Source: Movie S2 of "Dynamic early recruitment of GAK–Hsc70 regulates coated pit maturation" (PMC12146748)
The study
The authors use live-cell TIRF microscopy, which lights only a thin layer at the cell's lower surface, to test what GAK and its individual domains do in clathrin-mediated endocytosis in human ARPE19-HPV16 cells. GAK works with the chaperone Hsc70 and is known for removing clathrin from coated vesicles.

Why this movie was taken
It compares cells carrying normal GAK or GAK with one domain mutated. All cells stably express eGFP-tagged clathrin light chain a (eGFP-CLCa), marking clathrin-coated structures, and were treated with siRNA that depletes their own GAK but not the introduced mRuby-tagged GAK. Four panels, left to right: WT; Kinase* (kinase domain mutated); PTEN* (lipid-binding PTEN-like domain mutated); AP2* (AP2-binding mutated). Images are greyscale; the channel is not labelled but is presumably eGFP-CLCa. Acquired at 1 frame/s for 7.5 min, played 25 times faster; no clock. Scale bars 5 µm.

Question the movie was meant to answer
Does mutating GAK's kinase, PTEN-like or AP2-binding activity change the appearance or dynamic behaviour of clathrin-coated structures compared with WT GAK?

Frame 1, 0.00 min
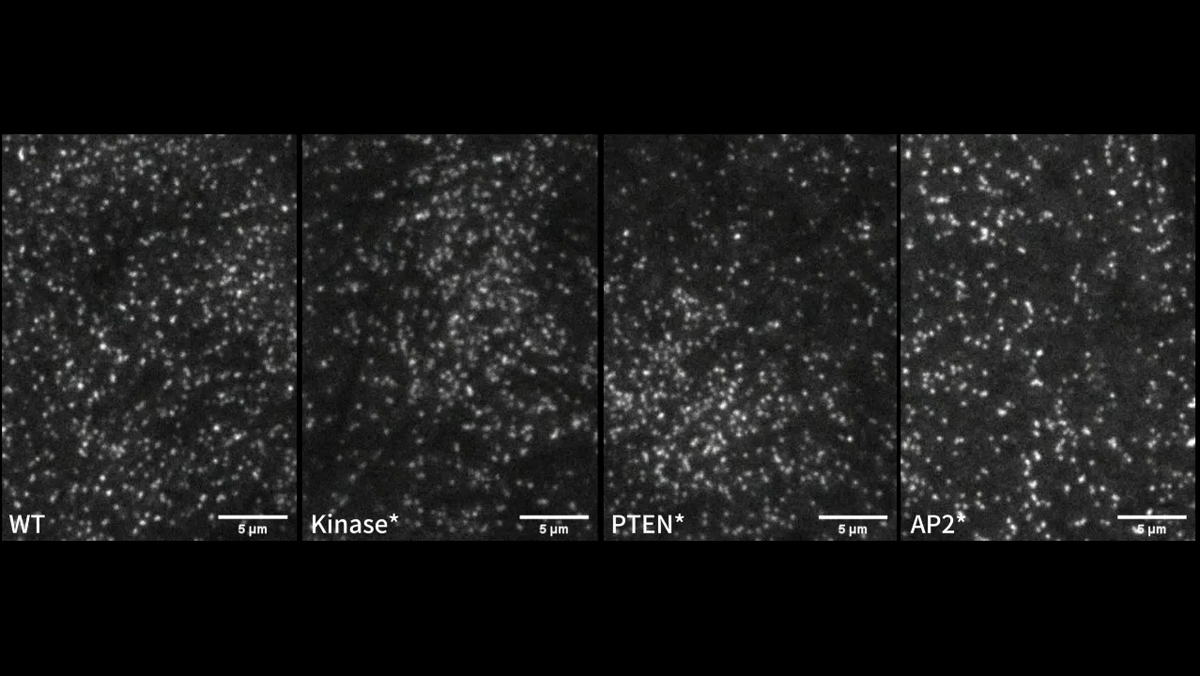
Each of these epithelial cells is building clathrin coats on the plasma membrane facing the coverslip. The adaptor AP2 binds PI(4,5)P2 and cargo and recruits clathrin triskelia, whose light chain carries the eGFP. The lattice curves into a pit, dynamin cuts it free, and GAK then brings in Hsc70 to strip the clathrin so that it can be reused. GAK's kinase can phosphorylate AP2's μ2 subunit in vitro, its PTEN-like domain binds phosphoinositides, and other motifs bind AP2. With endogenous GAK depleted, the cells should depend largely on the introduced version, so each panel tests one of these activities.

All four cells still assemble coats at the membrane, as each shows many discrete clathrin spots. WT membrane carries dense, mostly small puncta of varied brightness. The Kinase* and PTEN* cells make similar puncta, concentrated in one region of membrane, which may reflect how closely each cell adheres. The AP2* cell has sparser coats, many of them brighter, and the close-up shows elongated or clumped ones among single puncta. These could be enlarged lattices or neighbouring pits too close to resolve. One cell per condition cannot exclude cell-to-cell variation, and a still frame says nothing about turnover, which the coming frames must show.

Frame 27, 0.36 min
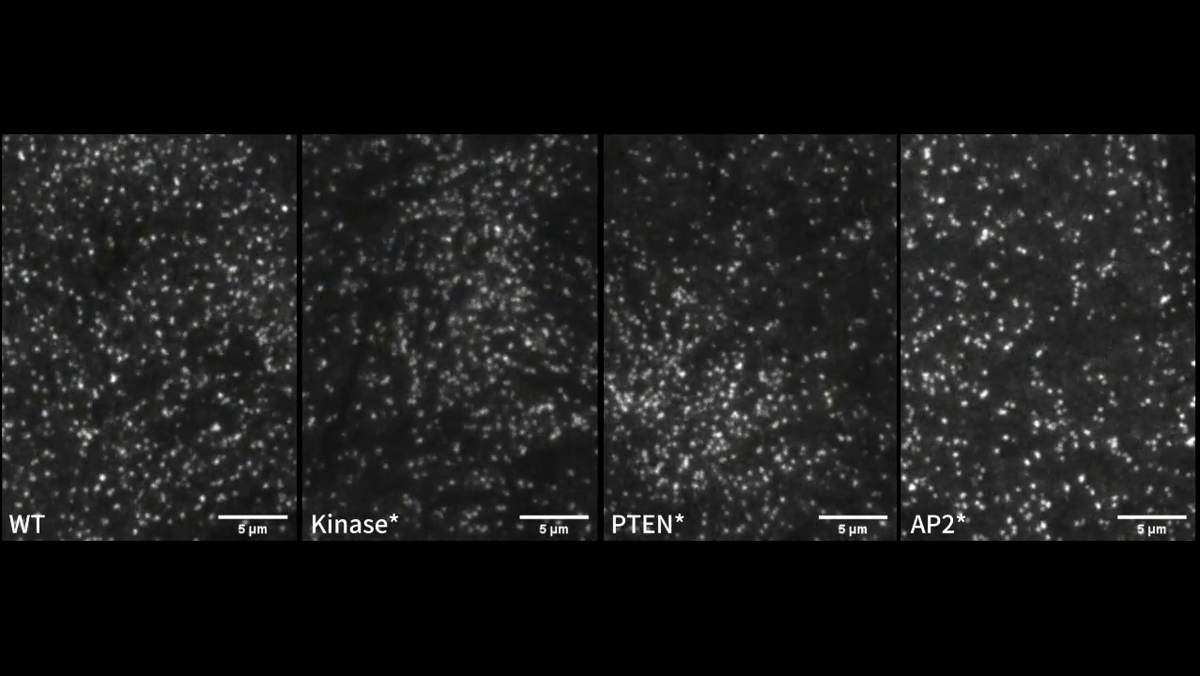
All four cells keep remaking their coats: over these 22 s individual clathrin spots appear, brighten or vanish, while each cell keeps roughly the same overall density and regional pattern. Assembly and loss are therefore roughly balanced, and none of the mutations has frozen the clathrin lattice.

AP2* coats behave unevenly. An elongated bright structure dims within about 7 s, leaving a short chain of separate puncta, so at least some of the clumps noted earlier were probably neighbouring pits. A paired bright coat holds for about 14 s, then fades, while another coat brightens and stays bright to the end, presumably by adding triskelia. A few bright ones persist throughout.

A disappearing spot may be a vesicle that was cut free and left the thin illuminated layer, one being uncoated, or an aborted pit; clathrin alone cannot separate these. The interval is also shorter than many productive pits live in other cells, so persistence here does not yet mean stalling.

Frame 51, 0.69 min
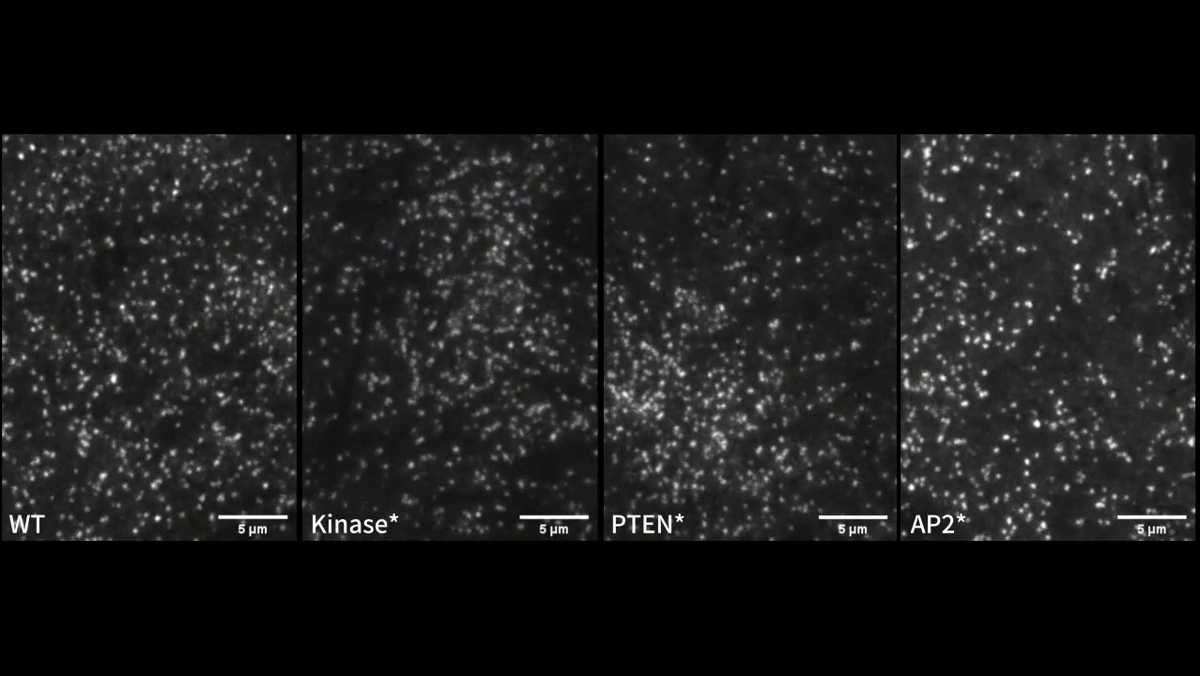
All four cells continue to exchange coats without changing their overall supply, and the PTEN* cell now shows how this turnover is organised. Its dense membrane contains local clusters of pits that outlast the brightness pattern of their members. One cluster rearranges from a few bright spots into an open, ring-like group and then a tighter one within about 20 s, while a bright coat nearby gradually dims. Pits probably nucleate repeatedly where AP2, phosphoinositides and cargo are concentrated, as at endocytic hotspots in other cells. Some rings might instead be pits bordering a flat lattice, or clathrin on an endosome close to the membrane. The mutation clearly does not stop clathrin remodelling here.

The AP2* coats remain sparser and often brighter, yet several bright ones fade while others brighten, so they are not generally stuck. A bright WT coat also persists through the whole interval, so persistence on this timescale is not specific to a mutant.

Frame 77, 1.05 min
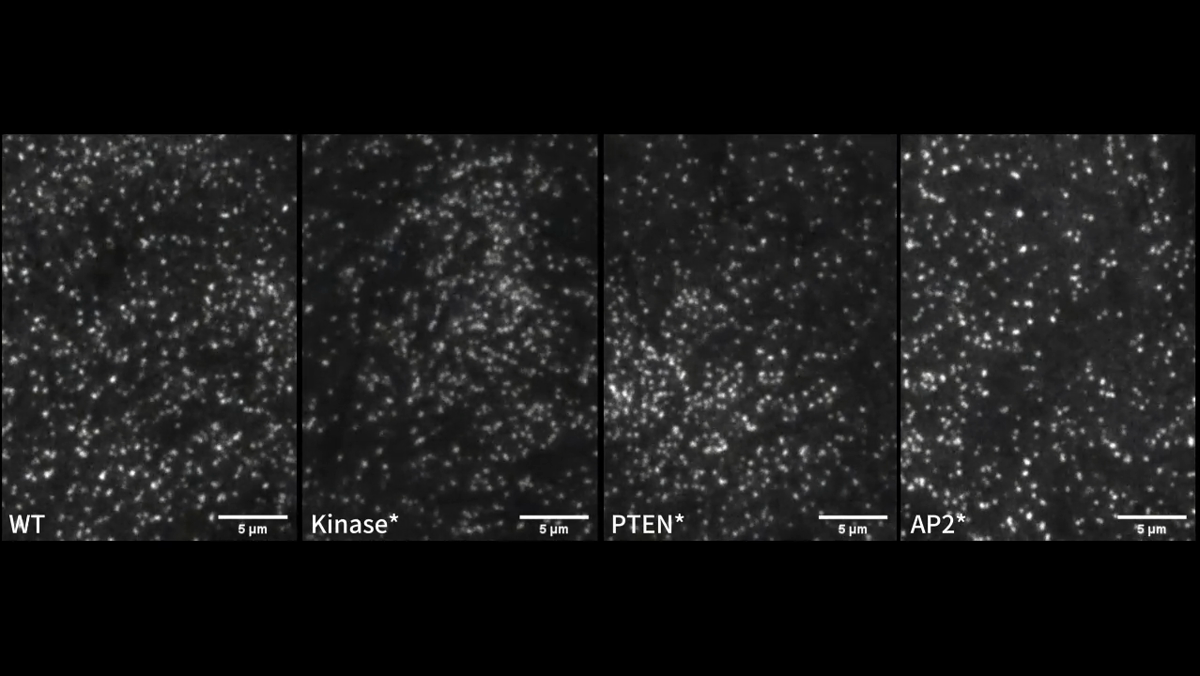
Local membrane organisation is outlasting the brightness of individual coats in both the Kinase* and PTEN* cells, so the clustering described earlier is not peculiar to the PTEN* mutation. In the PTEN* cell, a row of pits keeps its line for the whole 22 s, while the coat at its end brightens and then dims. A neighbouring dense group loses one arm within about 10 s but keeps its bright core. In the Kinase* cell, an arc of coats persists while a bright spot near it fades within about 8 s.

Rows and arcs suggest that something beneath or beside the membrane, perhaps cortical actin or adhesion edges, restricts where AP2 and clathrin assemble. No such structure is labelled, so this is a guess.

WT and AP2* cells keep their earlier densities, and AP2* coats stay sparser and often brighter. At just over a minute, a common lifetime for productive pits in other cells, no panel shows clathrin steadily accumulating or running out at the membrane.

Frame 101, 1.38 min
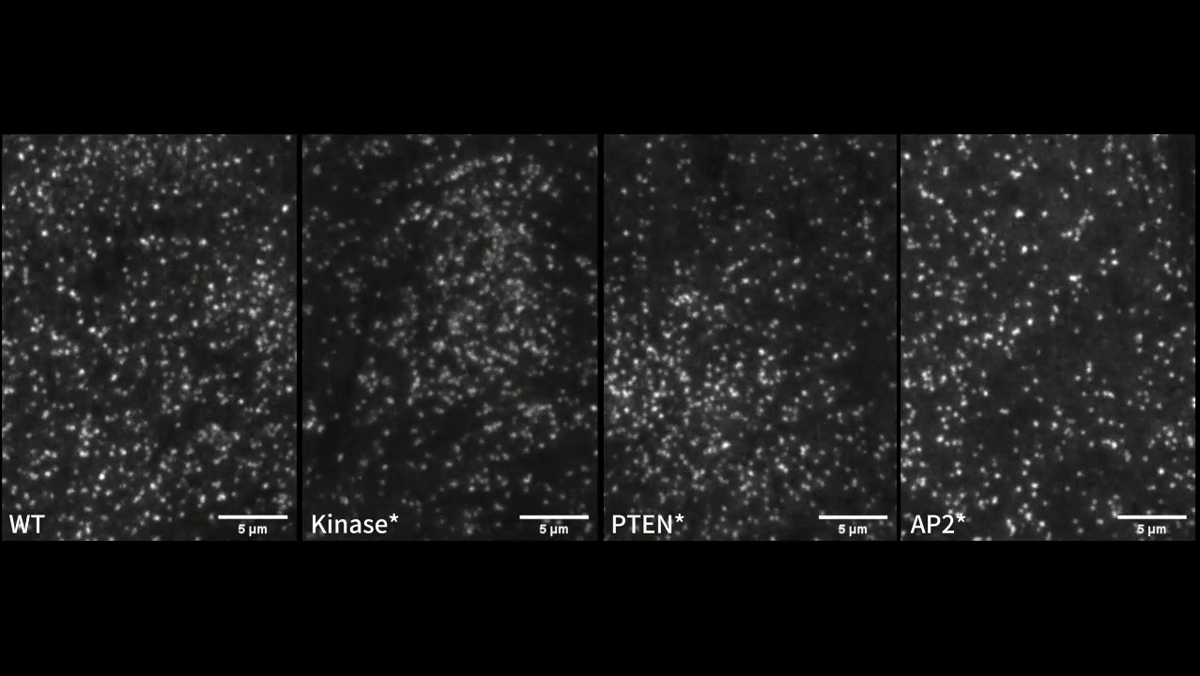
The PTEN* cell is redistributing clathrin among coats within its dense patch. A bright pair of coats there stays bright for about 7 s and then dims, while a different coat nearby becomes prominent, holds for several seconds and weakens by the end. The brightest part of the patch evens out, but many coats remain, so turnover is local and the patch as a whole is not being lost. The dimming could be uncoating, departure of vesicles from the thin illuminated layer, or partial lattice disassembly.

The Kinase* cell shows the same behaviour with fainter coats: a dense group loses brightness and loosens into an open cluster, while one coat at its edge brightens midway. Its crowded membrane makes some of these coats overlap, so individual lifetimes are hard to read.

AP2* membrane stays sparsely coated. At least one bright coat lasts the whole 20 s while others change around it, so long-lived and changing coats still coexist. WT keeps its overall density.

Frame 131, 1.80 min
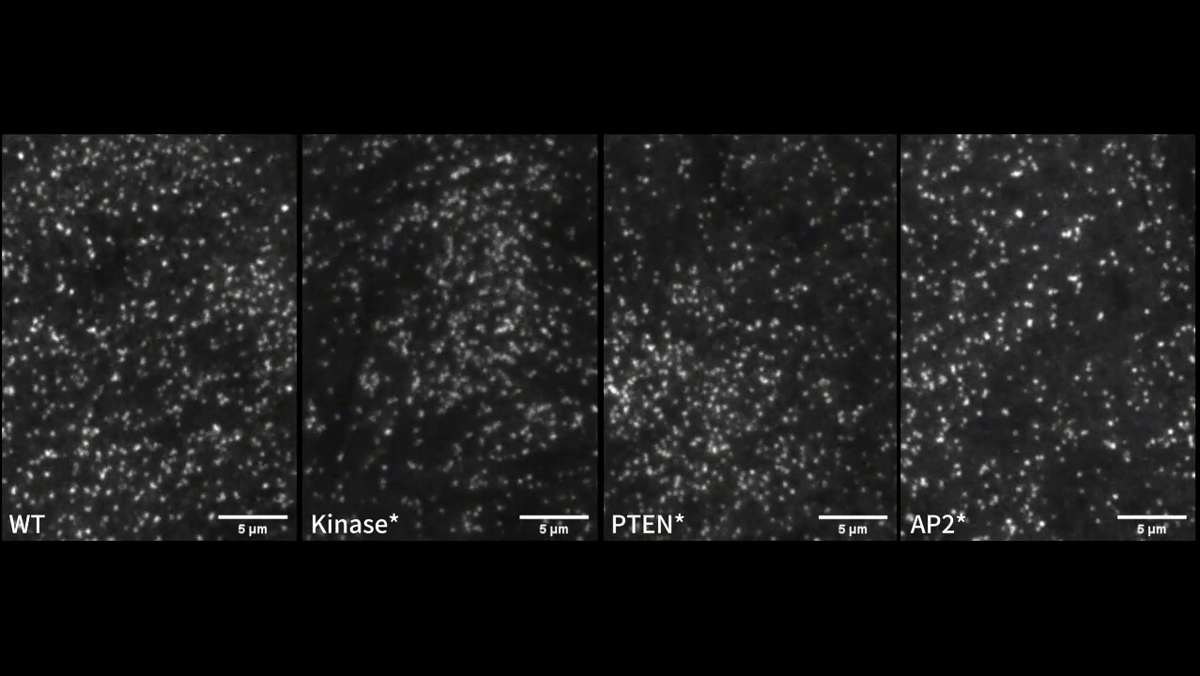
The PTEN* cell is reusing the same small membrane regions for successive coats, which fits the hotspot idea raised earlier. A bright coat low in its dense patch holds for about 4 s and then dims. By roughly 11 s, a different coat has brightened less than about 1 µm away, and it stays prominent to the end. Probably AP2, lipid or cargo stays concentrated there after one coat weakens, though two unrelated neighbouring pits could give the same sequence.

Clusters are not permanent, however. One at the upper edge of the patch peaks early around a bright core, then spreads into separate, dimmer puncta, and a hook-shaped group beside the patch breaks up over the 25 s. PTEN* clathrin is therefore still being lost from individual sites.

The Kinase* cell keeps a small ring of coats beside its dense region throughout. The AP2* membrane remains sparse, with at least one bright coat lasting the whole interval while others brighten or fade. WT density is unchanged.

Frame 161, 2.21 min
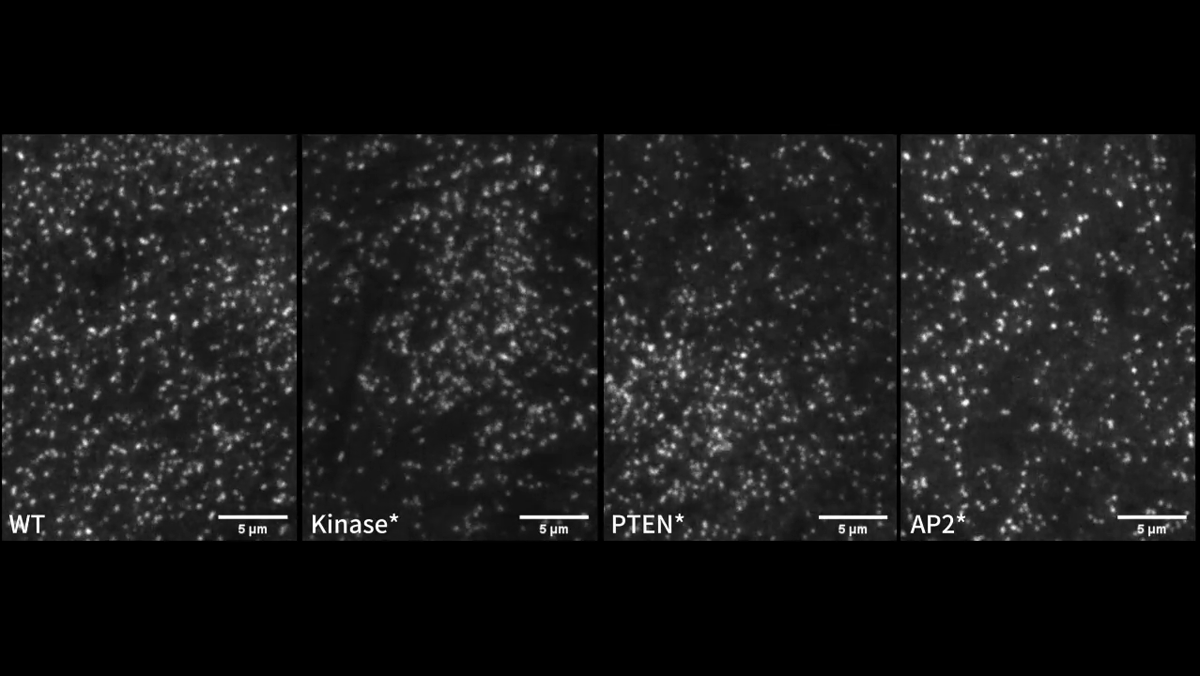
The PTEN* cell keeps gaining clathrin at some sites while losing it at others only micrometres away, so its coats are not changing in step. Low in the dense patch, a group of coats draws into a bright arc by about 12 s, holds for some 8 s, then blurs and dims by the end. Neighbouring pits assembling together could produce this, as could clathrin at the rim of a flat lattice or on an endosome near the membrane. Another coat at the patch's upper left weakens midway, then ends as one of the brightest, perhaps by adding triskelia again or because a new pit formed at the same spot.

The cluster at the patch's upper edge brightens again within about 8 s and then fades, which supports repeated use of a site, although its individual pits cannot be followed with certainty.

WT, Kinase* and AP2* keep their overall densities. AP2* membrane is still sparsely coated, and at least one bright coat lasts throughout. At over two minutes, no mutant shows wholesale clathrin accumulation or depletion.

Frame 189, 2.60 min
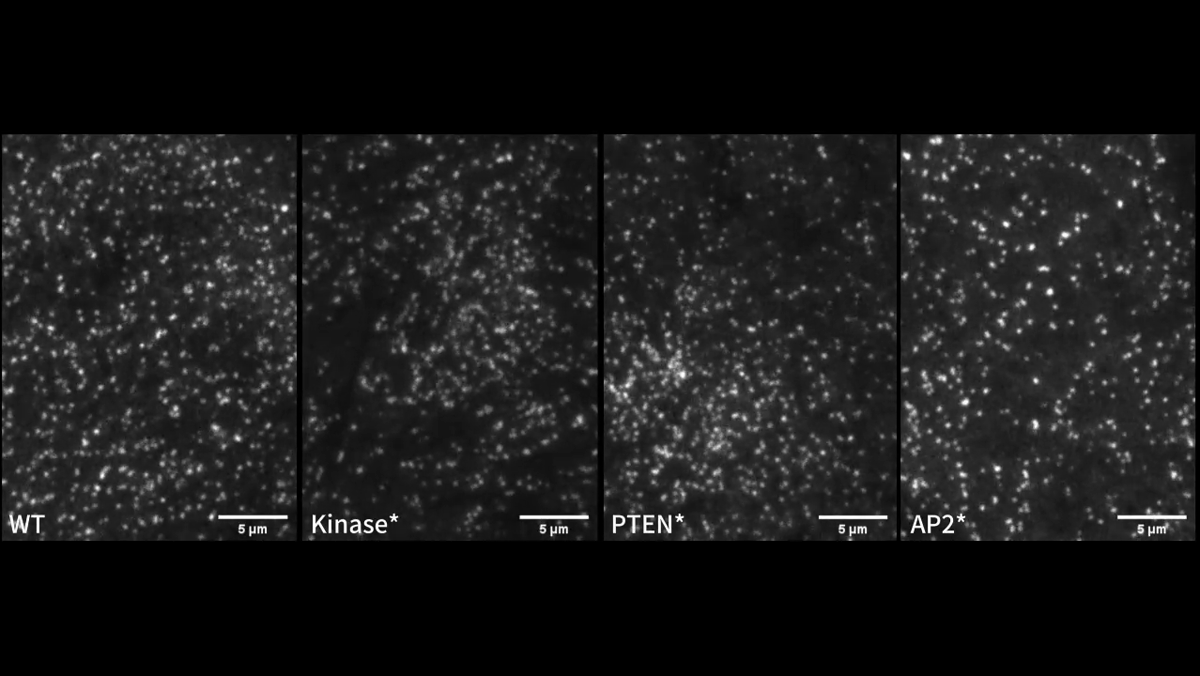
The PTEN* cell is shifting clathrin between neighbouring sites again. At the upper left of its dense patch, a cluster of coats gains a bright core by about 8 s and keeps it to the end, while the bright coat beside it, prominent at the start, gradually weakens. The low group that formed an arc earlier briefly regains a bright coat at about 4 s, then spreads into dimmer puncta. Clathrin probably accumulates wherever cargo, AP2 and lipid favour new or growing pits while neighbouring coats finish or abort, although overlapping pits could look the same.

Above the patch, a small ring of coats is clearest early and then loosens, while a short row beside it brightens at one end and dims again within about 20 s. These groupings therefore need not be stable lattices.

WT and Kinase* membranes keep their patterns. In the AP2* cell, several coats brighten while other bright ones persist, so its sparse population still includes growing coats.

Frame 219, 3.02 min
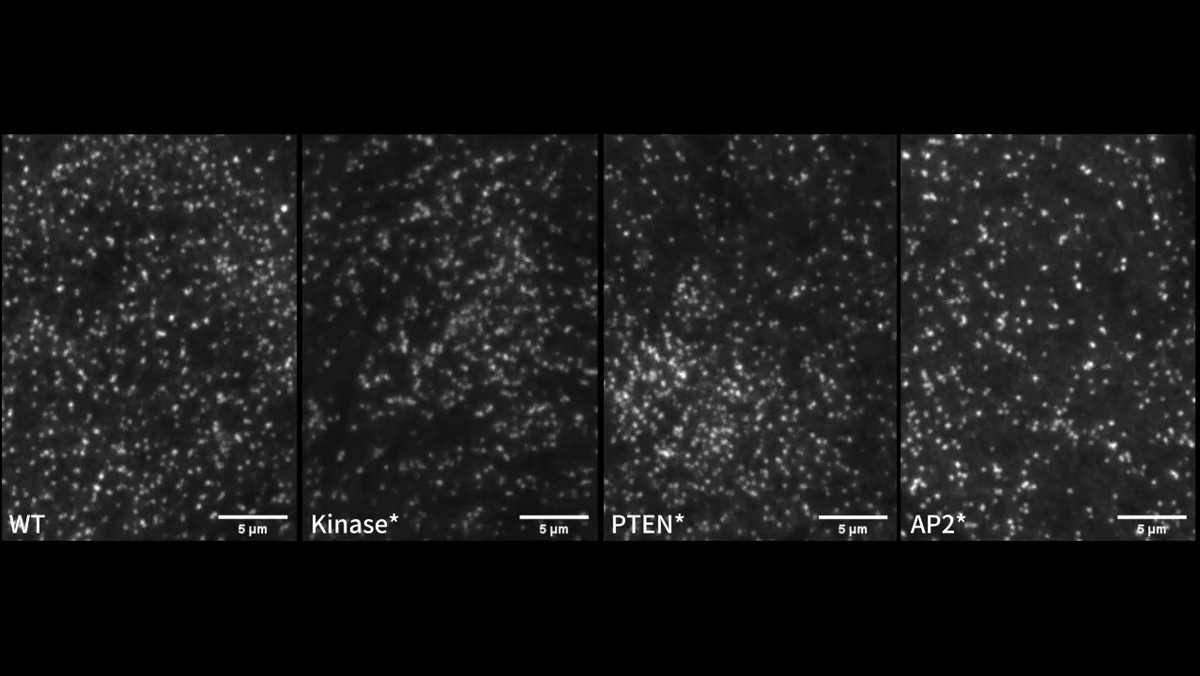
The PTEN* cell holds some coats while finishing others a few micrometres away, so this mutant still has a mix of lifetimes. At the upper left of its dense patch, the bright core noted earlier stays prominent for all 25 s. Above the patch, a bright coat lasts about 13 s and then largely fades, while another coat toward the middle brightens during the second half and remains bright. Clathrin is probably being added at one site as other coats finish or abort. The persistent core could be a slow pit, a flat lattice, or successive pits too close to resolve.

The low cluster brightens twice, near 4 s and again near 17–21 s, then spreads into dimmer puncta, giving further support for reuse of the same site.

In the AP2* cell, some prominent coats weaken while a bright pair appears elsewhere, so its sparse population is still turning over. WT and Kinase* membranes keep their overall patterns, and after three minutes no panel shows wholesale accumulation or loss of clathrin.

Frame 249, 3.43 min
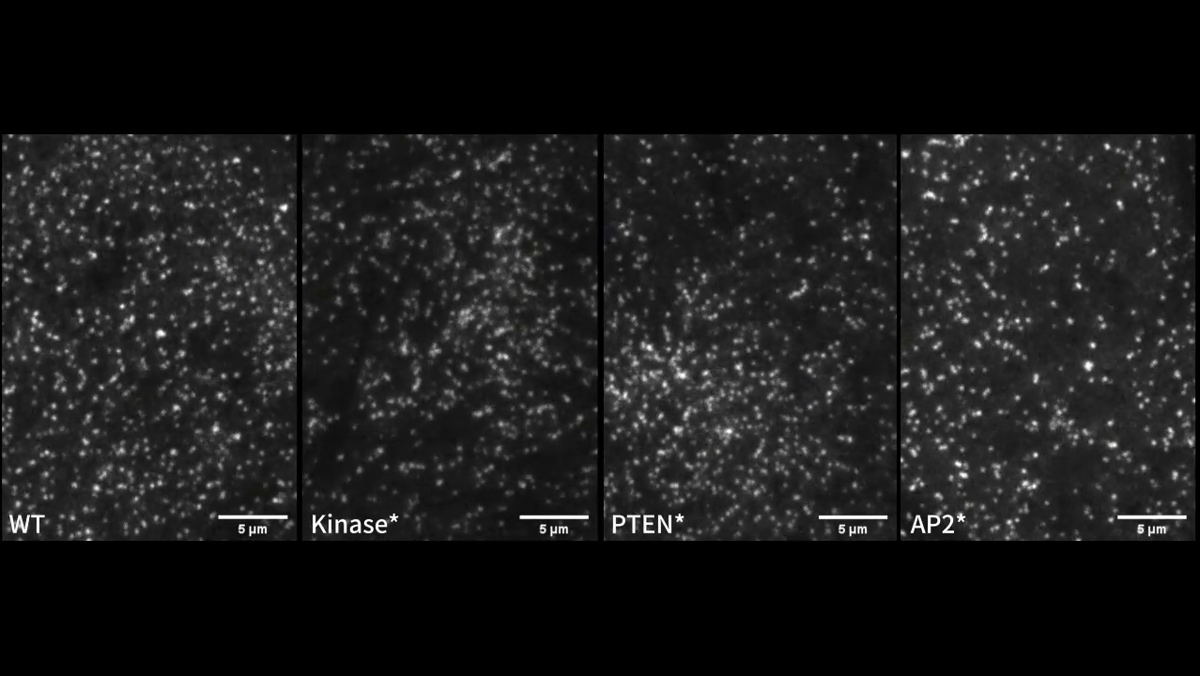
The PTEN* cell keeps opening new clathrin sites while older ones fade. Low in its dense patch, a bright coat persists for roughly 16 s and then dims. Nearer the middle of the patch, a compact bright group emerges at about the same time and stays to the end, probably from triskelia joining one growing coat or several close neighbours. Above the patch, a pair of puncta becomes a bright, curved chain, which could be adjoining pits, an extended lattice or a clathrin-bearing endosome near the membrane.

The upper-left core noted earlier is still bright. If it is one structure, it has now lasted about a minute, which is still within the range of productive pits in other cells and is not clear evidence of stalling.

In the Kinase* cell, one coat in the dense region stands out from about 12 s to 20 s, then weakens as a nearby cluster becomes brighter. A bright AP2* coat persists and intensifies in its sparse surroundings, while WT also holds a bright coat. Overall densities remain steady in all four cells.

